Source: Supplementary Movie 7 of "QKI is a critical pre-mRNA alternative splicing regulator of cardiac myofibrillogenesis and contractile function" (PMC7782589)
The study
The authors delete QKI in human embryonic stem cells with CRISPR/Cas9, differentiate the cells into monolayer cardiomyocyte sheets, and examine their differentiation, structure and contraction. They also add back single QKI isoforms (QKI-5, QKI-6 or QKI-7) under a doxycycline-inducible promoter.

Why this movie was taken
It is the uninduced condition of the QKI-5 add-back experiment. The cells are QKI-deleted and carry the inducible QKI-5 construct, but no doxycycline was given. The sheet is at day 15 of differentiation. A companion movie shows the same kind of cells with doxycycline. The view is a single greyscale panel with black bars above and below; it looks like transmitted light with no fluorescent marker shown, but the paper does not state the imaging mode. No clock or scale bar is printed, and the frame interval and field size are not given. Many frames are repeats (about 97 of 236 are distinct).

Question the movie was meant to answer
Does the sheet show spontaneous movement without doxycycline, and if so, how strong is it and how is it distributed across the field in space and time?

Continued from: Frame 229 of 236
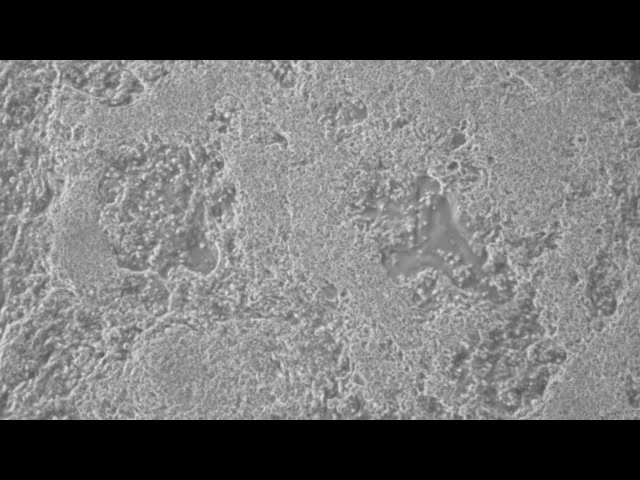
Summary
In a working cardiomyocyte sheet, excitation spreads through gap junctions, calcium activates the sarcomeres, and shortening cells pull on their neighbours. This sheet lacks endogenous QKI, and without doxycycline QKI-5 should be off, barring leak. It nevertheless beats, weakly and rhythmically. The movie opens near the peak of one contraction, which relaxes by about frame 13; others peak near frames 67, 132 and 198, with long rests between. Each time the bridge cells move away from the cell-filled gap, and cells around the dense expanse beyond the bare area converge on its interior. Every region then returns to its resting place.

The displacement is tiny, at most about 0.3% of the field width, which is why single frames look unchanged. The encoding softens the grain during motion, but the landmarks stay displaced in freshly redrawn images while bare substrate and rounded cells hold still, so the movement is not an artefact.

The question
Yes, there is spontaneous movement without doxycycline. It is weak, patchy and slow: onsets come 65–66 frames apart, and each contraction stays above half its size for roughly 15 frames. About half the field moves appreciably. The bridge and the dense expanse move most; the dense area below the gap, the rough clusters and the gap's rounded cells hardly move. The moving regions share one rhythm but not exact timing. The bridge and outer band lead, the far side of the expanse starts about 4 to 8 frames later, and the outer band lets go while the far side is still held. So the asynchrony here is a repeated lag of several frames with large silent areas, not independent rhythms, and the encoding makes the exact lags approximate.

In the doxycycline-treated companion nearly the whole sheet moves, by roughly ten times as much at the typical position, every 26 frames or so. That supports QKI-5 restoring strength, provided that the scale and playback rate match, which neither movie states, and that one pair of fields is typical.

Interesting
1. Pacing here is regular while shortening is small. Probably excitation is more intact than force generation: in adult mouse heart, loss of QKI disrupts sarcomeres and missplices sarcomere and calcium-handling transcripts (PMC10202634). Confidence in the regular beat is high, in the cause low. Calcium or voltage imaging with pacing, alongside α-actinin staining and traction measurement, would separate these.

2. The slow rate may not be a fixed effect of QKI loss. Another QKI-deleted sheet from this study at day 15 beats weakly but about every 28 frames, like the undeleted day-15 sheet. Differences in culture, cell density or pacemaker-like cells could explain the slower rhythm here. Confidence is low to moderate, as playback rates are unstated. Counting beats in several timed wells per line would test it.

3. Parts of the sheet that look continuous stay silent. They may contain few cardiomyocytes, since other QKI-null human stem cells showed reduced NKX2.5 reporter at day 8 (PMC9122611), or be poorly coupled or strongly adherent. Confidence in the patchiness is high, in its cause low. Troponin and connexin-43 staining registered to the movement map would decide, and repeating the map after doxycycline would show whether QKI-5 recruits the silent areas.

